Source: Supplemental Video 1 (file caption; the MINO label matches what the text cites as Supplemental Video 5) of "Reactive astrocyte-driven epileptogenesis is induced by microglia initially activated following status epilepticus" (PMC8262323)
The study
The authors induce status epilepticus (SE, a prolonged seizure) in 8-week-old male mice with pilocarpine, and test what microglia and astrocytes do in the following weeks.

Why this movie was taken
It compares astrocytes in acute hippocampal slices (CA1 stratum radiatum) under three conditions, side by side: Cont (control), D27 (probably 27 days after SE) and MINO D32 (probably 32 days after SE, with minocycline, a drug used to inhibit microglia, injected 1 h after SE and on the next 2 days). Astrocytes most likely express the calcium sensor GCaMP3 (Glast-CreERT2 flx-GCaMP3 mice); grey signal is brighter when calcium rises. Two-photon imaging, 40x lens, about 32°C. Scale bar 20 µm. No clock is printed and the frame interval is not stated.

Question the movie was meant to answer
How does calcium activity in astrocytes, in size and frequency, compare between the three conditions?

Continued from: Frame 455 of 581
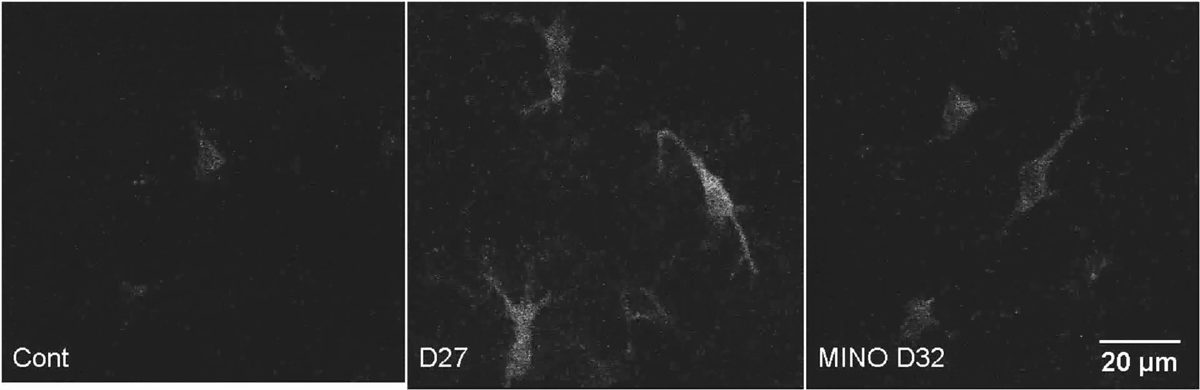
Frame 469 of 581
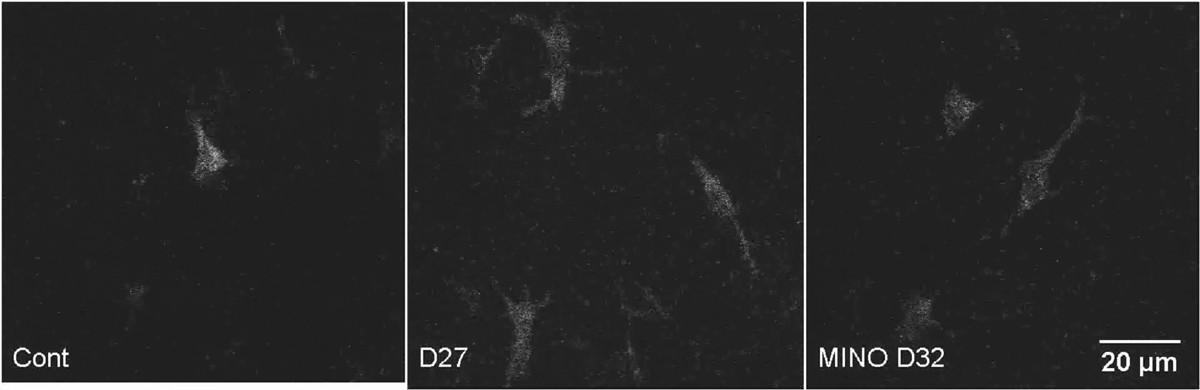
The central control astrocyte fires a third clear transient soon after its second. It sits near rest for most of this interval, then its soma and short process rise together within one sampled step and stay high. The abrupt rise fits IP3-receptor amplification, and the short gap shows that its stores can support another release quickly. Control somatic events, which I called rare, are clustering in this one cell.

The elongated D27 astrocyte ends its fourth transient in the order it spread: the hook fades first and the soma then declines steadily, while the opposite process outlasts the hook. Between the lower thick-branched and smaller cells, a short process flares and fades alone as the smaller cell's lower descending process brightens for longer, so local release follows their larger responses. At the end, the upper thick-branched cell's top branch and nearby arbor brighten with its trunk steady, resembling the prelude to its second large transient, though it may stay local.

Minocycline-treated astrocytes show no clear transient.

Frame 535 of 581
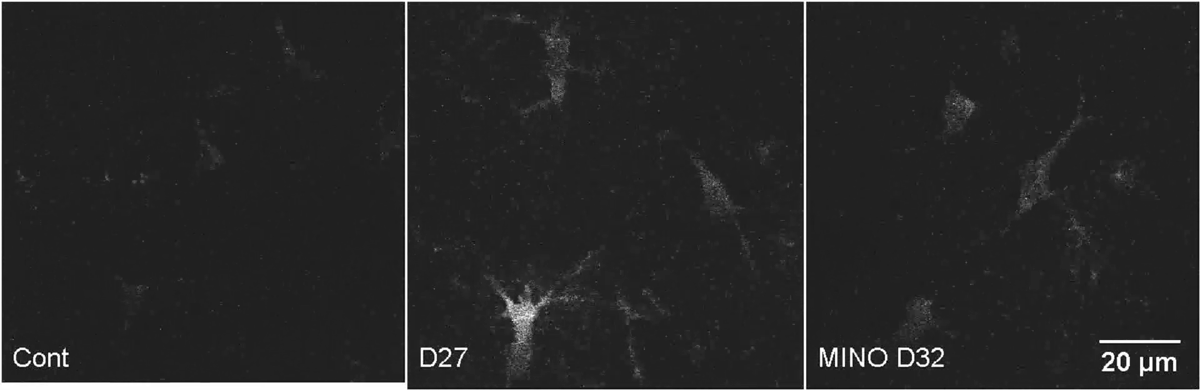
The lower thick-branched D27 astrocyte builds to another large transient through repeated activity in its branches. One oblique branch brightens, fades, then flares more strongly with its fine arbor while the trunk stays near rest. As that signal moves into more distant arbor, the branch toward the smaller cell lights up. Only then does the upper trunk flare where these branches meet, along with a thin ascending branch, while the lower trunk lags. This repeats the earlier junction-first pattern and suggests that successive branch release, perhaps summing IP3 or calcium, brings IP3 receptors there to threshold.

The upper thick-branched cell's top-branch activity fades without recruiting its trunk, so the apparent prelude stayed local. The elongated cell's soma returns to rest, but the process opposite the hook brightens again several times together with arbor beside it, weak events that do not reach the soma. The smaller cell's processes rise only modestly after the descending one recovers.

In minocycline tissue, a branched process beside the central astrocyte and a separate patch brighten late, with that cell's soma steady. The central control astrocyte soon returns to rest and stays there, ending its cluster of transients for now; later a patch of control arbor away from it flares for about 15 frames.

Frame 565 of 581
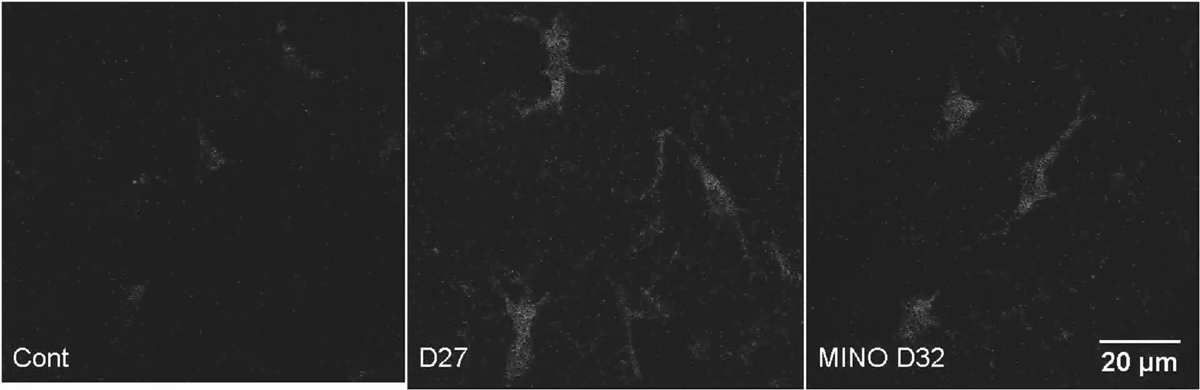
The lower thick-branched D27 astrocyte completes its large transient by sending calcium outward. Its lagging lower trunk catches up while fine arbor above the branch junction lights up and then becomes fainter and more distant, so the junction, after probably integrating branch input, now seems to drive a regenerative wave both down the trunk and into twigs. The trunk stays high briefly, drops steeply and then settles slowly, repeating its earlier recovery. The smaller cell's descending process flares during the neighbour's peak and fades, which permits relay or shared input but proves neither. A separate process near the elongated cell then brightens and fades alone.

The elongated cell probably begins a fifth transient. A faint arbor patch beyond the hook's downturned limb brightens before the limb itself, while the soma remains near rest. The favoured initiation site may therefore lie farther out than the hook, unless that patch belongs to a neighbour.

In minocycline tissue, the branched process and separate patch fade with the central soma steady, but the lowest soma makes a small rise late in the interval, much weaker than its earlier transient. Control somata stay at rest while a peripheral patch of arbor brightens for tens of frames, a local event.

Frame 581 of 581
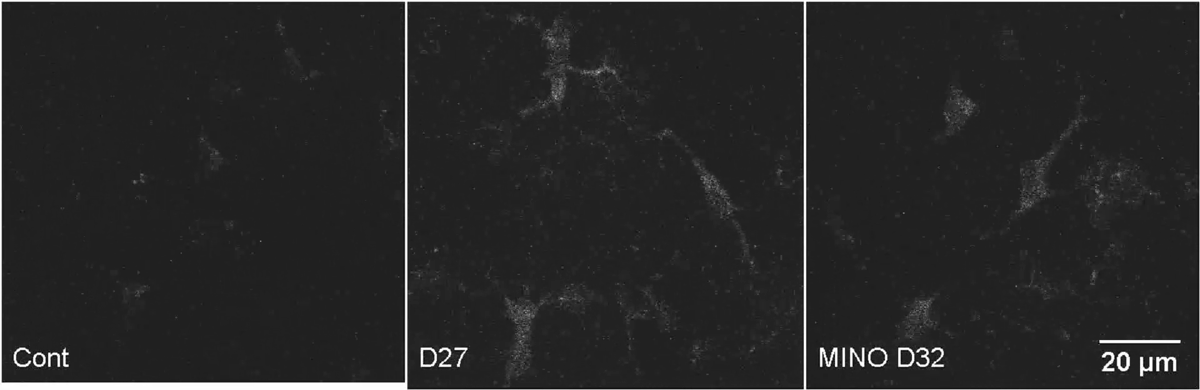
The elongated D27 astrocyte keeps its latest activity in its processes, so the fifth transient I anticipated does not become a clear somatic one. The hook brightens and fades while the soma changes little. Arbor beside the opposite process flares, then the stretch of that process next to this arbor lights up and calcium fills it out to its visible tip, not into the soma, suggesting a second initiation site or input from a neighbour. The upper thick-branched cell's side branch then flares toward the fading hook with its trunk steady; relay between them is possible but unproven. The lower thick-branched cell's branch toward the smaller cell also brightens without its trunk.

In minocycline tissue, a spot beside the central astrocyte expands into arbor about 20 µm wide while that soma holds steady, fitting regenerative spread, perhaps within a neighbour. The lowest soma makes another small rise. Control somata rest; a faint patch of arbor below the central cell brightens, a local event.

Overall, D27 tissue was active most often and over the largest area, minocycline tissue less and mostly locally, and control tissue least, apart from one cell's somatic cluster. One field per condition cannot establish a treatment effect.

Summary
Astrocytes in CA1 signal through calcium: fine branches near synapses respond locally, and IP3 receptors probably amplify some responses into whole-cell transients that pumps then clear. Times are frame numbers because the interval is unstated.

D27 astrocytes alternated between these modes. The elongated cell fired four somatic transients (about 20–50, 100–120, 258–285 and 440–470). The first probably started in arbor at one end and reached the hooked process last; the other three began at the hook, and the second and fourth crossed the soma into the opposite process. The upper thick-branched cell fired twice, from periphery to trunk and out again (97–117, 325–361). The lower one fired three times (around 295, 445–455 and 533–560). Three cells were nearly synchronous around 445, but no tissue-wide wave appeared.

Minocycline-treated astrocytes mostly signalled in branches and patches of arbor, with two clear somatic transients in different cells (335–360, 433–447) and small late rises in one. One control astrocyte fired three brief somatic transients (363–378, 449–457, 465–480), the first starting in its process. The other control somata stayed at rest, but small patches of control arbor were active, one of them repeatedly (about 195–372).

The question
The movie answers partly. By one fixed brightness threshold, about 6% of the D27 field was active on average, about 2.4% of the minocycline field and 0.6% of the control field, so frequency and spread are clearly ranked here. The same threshold detects less in dimmer tissue, so these ratios partly depend on resting brightness. Size is less clear. The brightest rises are in the two thick-branched D27 cells, but the control soma's rise matched those of the elongated D27 soma and the upper minocycline soma within about twofold. Relative to its dim resting signal it rose four- to fivefold, as much as most D27 cells. The pattern fits enhanced signalling after SE and a weaker state after minocycline. However, each condition is one field with few cells, D27 and D32 are different days, and no untreated D32 slice is shown. In other work GCaMP3 also detects small process events less readily than GCaMP6f (PMC5524333). Microglia are not visible, so their role is untested here.

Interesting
1. The elongated D27 astrocyte starts three of its four somatic transients at its hooked end (100, 258, 440), and the hook flares again at 565 without the soma. This could mark strong synaptic input or sensitive stores. I am fairly sure of the repetition, unsure of the cause. In another movie of this study, transients persist in the panel labelled post TTX, so action potentials are probably not essential. Blocking glutamate receptors, or uncaging IP3 at different branches, would separate the two.

2. The lower thick-branched D27 astrocyte fires where active branches meet, after repeated branch events (445, 533), whereas isolated branch events often fail to recruit its trunk. Its first large event (295) instead began near the lower trunk. Branch calcium or IP3 may sum to a threshold. Confidence is moderate, from two of three events. Uncaging IP3 in one versus two branches, with and without IP3R2, would test it. In other work, loss of IP3R2 reduces but does not abolish events in fine processes (PMC8533159), so branch events might survive while trunk events fail.

3. The central minocycline-treated soma never responds although its own processes (209, 374) and adjacent arbor (160, 331, 525, 575) flare repeatedly. In the same field, arbor activity precedes somatic transients in the upper cell by about five frames and in the lowest by about twelve. Branch-to-soma coupling is therefore not lost in minocycline tissue; it may differ between cells. Confidence is low because patches may belong to neighbours whose somata are out of focus. Sparse labelling with volumetric imaging, alongside untreated SE slices of the same day, would show whether coupling differs.

